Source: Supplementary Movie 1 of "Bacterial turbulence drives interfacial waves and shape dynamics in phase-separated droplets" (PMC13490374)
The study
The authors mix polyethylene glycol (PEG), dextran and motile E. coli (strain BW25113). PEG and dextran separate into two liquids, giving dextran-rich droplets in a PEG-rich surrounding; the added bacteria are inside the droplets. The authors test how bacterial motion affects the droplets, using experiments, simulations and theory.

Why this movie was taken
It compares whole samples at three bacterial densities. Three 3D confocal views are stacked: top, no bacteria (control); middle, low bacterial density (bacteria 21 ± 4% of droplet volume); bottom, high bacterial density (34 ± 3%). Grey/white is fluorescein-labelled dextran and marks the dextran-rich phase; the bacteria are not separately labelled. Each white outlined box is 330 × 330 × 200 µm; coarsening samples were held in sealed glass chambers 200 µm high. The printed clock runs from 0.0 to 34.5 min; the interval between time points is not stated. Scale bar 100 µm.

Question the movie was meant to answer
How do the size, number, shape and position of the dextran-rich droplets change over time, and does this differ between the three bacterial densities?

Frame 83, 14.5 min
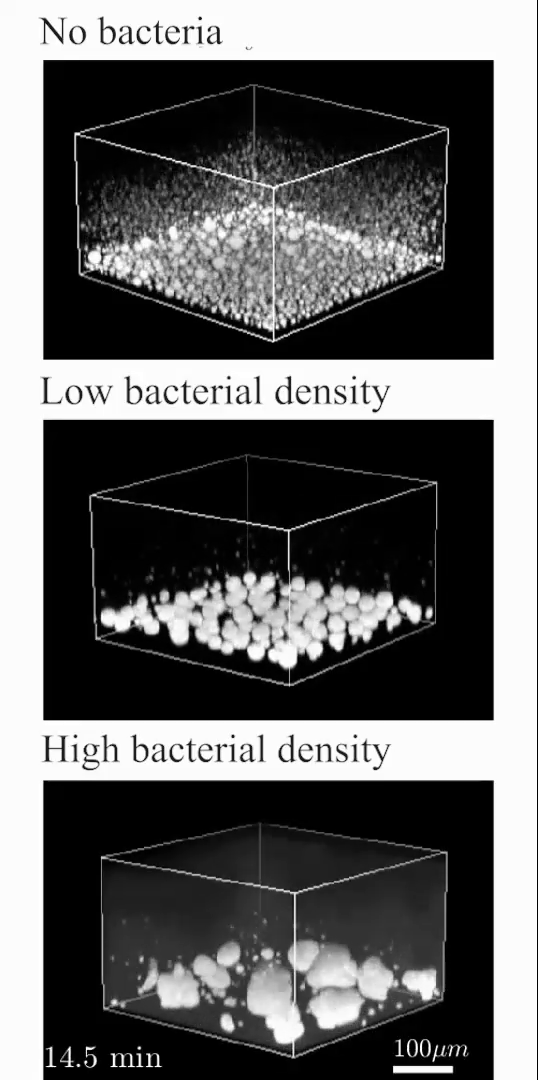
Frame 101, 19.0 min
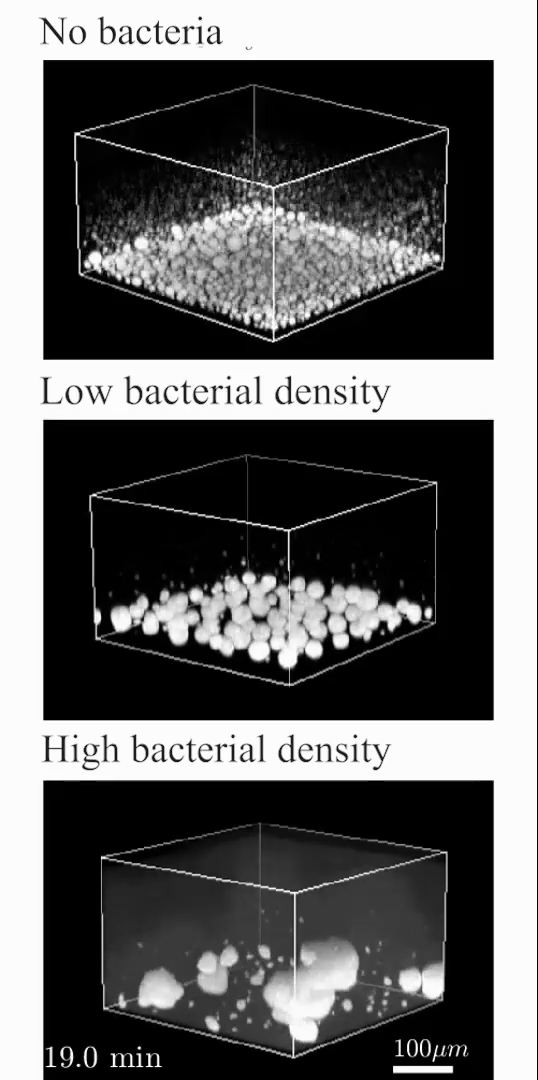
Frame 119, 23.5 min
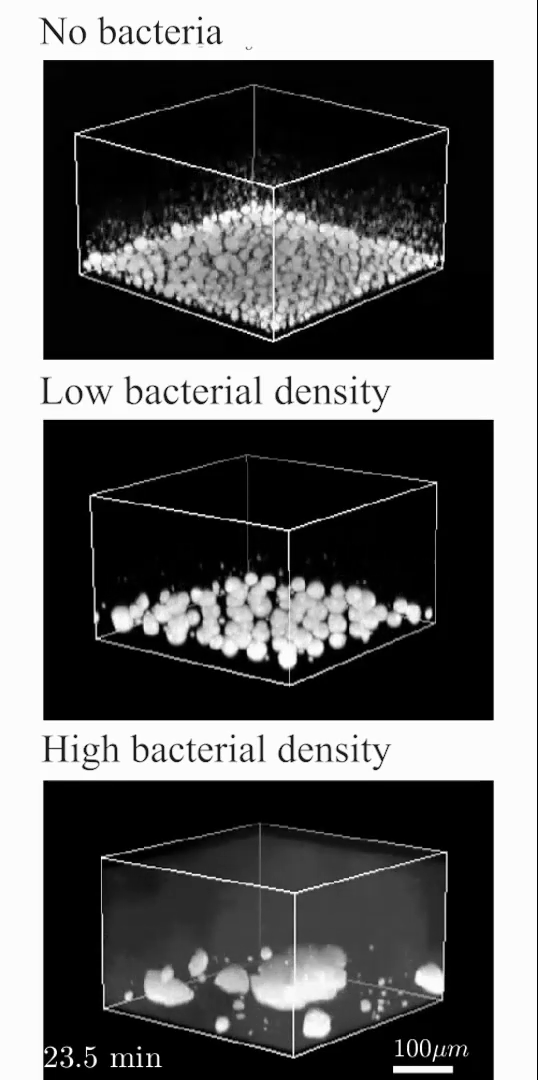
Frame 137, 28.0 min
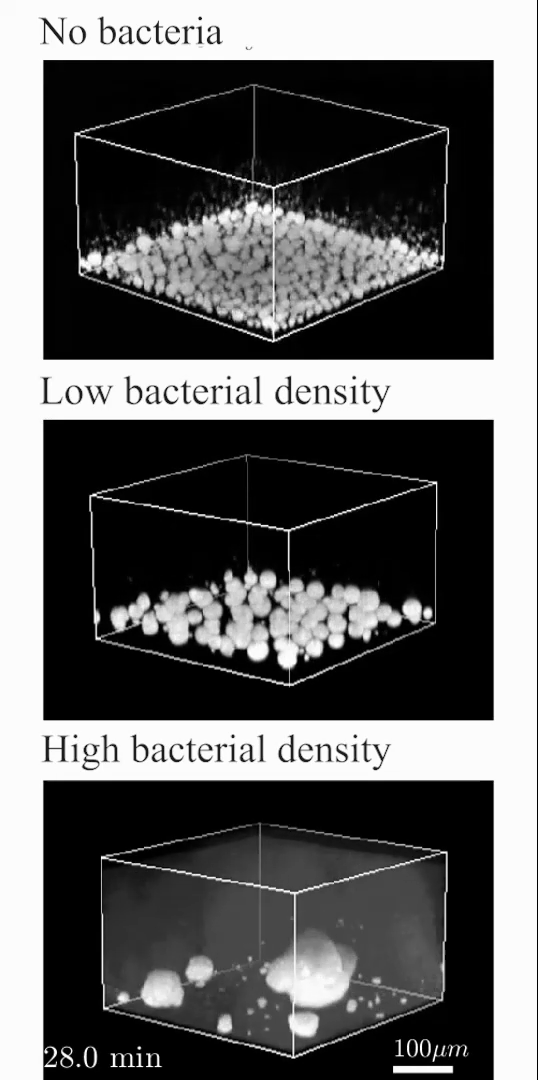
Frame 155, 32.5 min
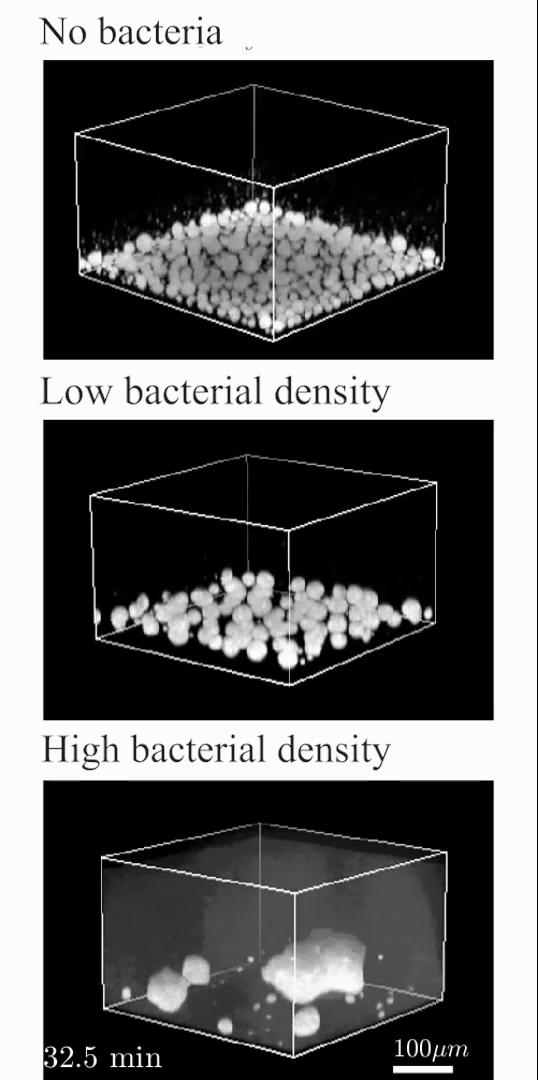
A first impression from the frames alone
Droplet sizes split into a few giants and tiny remnants while the low-density layer becomes uniform. At high density, most intermediate sizes disappear. By late times there is one body of more than 100 µm, a few of about 35–60 µm, and specks of roughly 10 µm or less. Over the same interval the low-density sample narrows toward rounded droplets of about 20–27 µm. Two distinct size classes suggest runaway growth: above a certain size, droplets may carry enough swimmers to move, meet and fuse, while smaller ones stay inert. Ordinary random coalescence usually gives one broad distribution. Early sinking of the large droplets and open side boundaries could also produce the pattern.

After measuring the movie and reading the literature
One giant droplet forms; two-class split not shown
In the one crowded-bacteria sample filmed, most of the liquid ends up in a single giant droplet, as the authors themselves report, but the droplets do not form two size classes, and in a second movie larger droplets wobble more without clearly travelling further.

The first reader saw the high-density sample split into giants and remnants while the low-density layer became uniform, and proposed that droplets above some size carry enough swimmers to move and fuse while smaller ones stay inert.

The test this needs, merger rate against size, could not be run: Movie 1 is a crowded projection, and Movie 5 shows almost no merging in 100 s. Cause is therefore untested.

Half of the observation holds, in one field. At high density, objects fall from 57 at 10 min to 21 at 34.5 min, and one body of roughly 95 µm holds 76-81% of estimated volume after 30 min. The others form a ladder from 4 to 52 µm, and specks dwindle too (37 to 11), so there are not two classes. The low-density layer does not narrow: median 16-18 µm and CV 0.25-0.36 at 14 of 14 times from 8 min on. It looks arrested. The printed scale bar disagrees with the box.

Movie 5, a larger high-density field of unknown age, has one broad size peak with one or two outliers; a one-component fit wins in 9 of 9 cases, and no droplet dominates (largest 28%). Larger droplets wobble more: about 2.3 µm in 19 s for 9-13 µm droplets, 6.5 µm for 30-45 µm. But net travel, with wobble averaged out, shows no dependence on size between 9 and 45 µm (116 droplets, slope 0.13, CI -0.36 to 0.65). Middle sizes are not inert: 105 of 107 droplets of 9-30 µm moved more than 1 µm. A step near 9 µm is hinted at, but most smaller objects could be debris.

Merging simulations from the 14-min sizes leave 35-48% in the largest if merging ignores size; favouring large droplets by reach alone already covers the observed 76-79%. From the 10-min sizes, inflated by overlap, size-blind merging reaches 67%. So a size bias is favoured, not proven, and size-dependent motion is not required.

The paper holds the main result. It says the high-density state is dominated by a few large droplets and low-density growth saturates at pinned contact lines. Supplementary Figure 16 plots the size distributions with the non-motile control: about 94% of volume above 20 µm radius for motile high density, none for non-motile. It also describes a feedback through faster sinking. Main Figures 1 and 5 could not be opened. What is left as new is a wobble-size relation in one movie, which is expected from droplet-filling shape changes and of low interest.

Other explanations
1. Early unequal sinking or stirring seeds one large body, and later merging is ordinary (about 20% alone; likely contributes). For: largest already 47% at 10 min; size-blind merging then gives 47-67%. Against: that 10-min body is partly overlap; from 8 and 14 min size-blind merging gives at most 47-48%.
2. A mobility threshold (about 8%). For: over all 160 tracks >3 µm, a step near 9 µm fits net travel better than a line (BIC 78.7 v 85.3), and in a check only 43% (n=21) and 56% (n=18) of objects in the 3-6 and 6-9 µm bins exceed 1 µm, against 93-100% above. Against: most objects below 9 µm have pale rims and may be debris (only 3 of 3-6 µm and 11 of 6-9 µm stay after the rim cut, and 11 of those 14 move >1 µm); with the cut the step's edge almost vanishes (39.5 v 40.7). For wobble a line beats a step over the whole range (-88.5 v -67.6), but between 9 and 30 µm the two tie (-136.8 v -137.4). So a threshold near 9 µm is not excluded; one separating giants from middle sizes is not seen.
3. Loss through open sides or dimming (about 5% as main cause): volume is not conserved, but this does not make a giant.
4. Passive loading by dense cells: not sufficient for R>20 µm, though it speeds sinking.

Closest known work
PMC13490374 (source, opened): same final state, same low/high contrast, non-motile control and activity explanation. Left over: only the relation of floor wobble to size in Movie 5, which is an expected consequence of droplet-filling shape changes. PMC5613015 (opened, passages): theory that unequal droplet sizes raise collision rates in turbulence and may cause runaway growth; same logic, different system. PMC12541401 (opened, passages): E. coli in quasi-2D droplets, where a core/shell state needs both large size and high cell density; a size condition, but oxygen-driven and not about merging. PMC7960712 (abstract only): liposome-stabilised motile PEG/dextran droplets, no bacteria-driven coarsening. Six searches gave nothing closer.

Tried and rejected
My first version claimed that larger droplets move more in exact proportion to size and that this lets one outgrow the rest. The follow-up narrows it to wobble: net travel is flat with size from 9 to 45 µm, and the slope-1 fit leaned on the ends of the size range, including possible debris. Changing the link distance (4, 8, 15 µm) did not alter this.
Two segmentations rejected (a check for the low-density layer only) and circle fits cleaned of box lines. Two classes rejected in Movie 5: one Gaussian component in log diameter has the lowest BIC in 9 of 9 cut/time combinations. Movie 1 step sizes (about 3 µm for 4-40 µm, 7 and 12 µm above) not relied on: matching windows grow with size, 16-36% of objects below 40 µm went unmatched, and shape change is included. Printed scale bar not used. The source text was opened in a check, before measuring finished, so measurements were not blind.

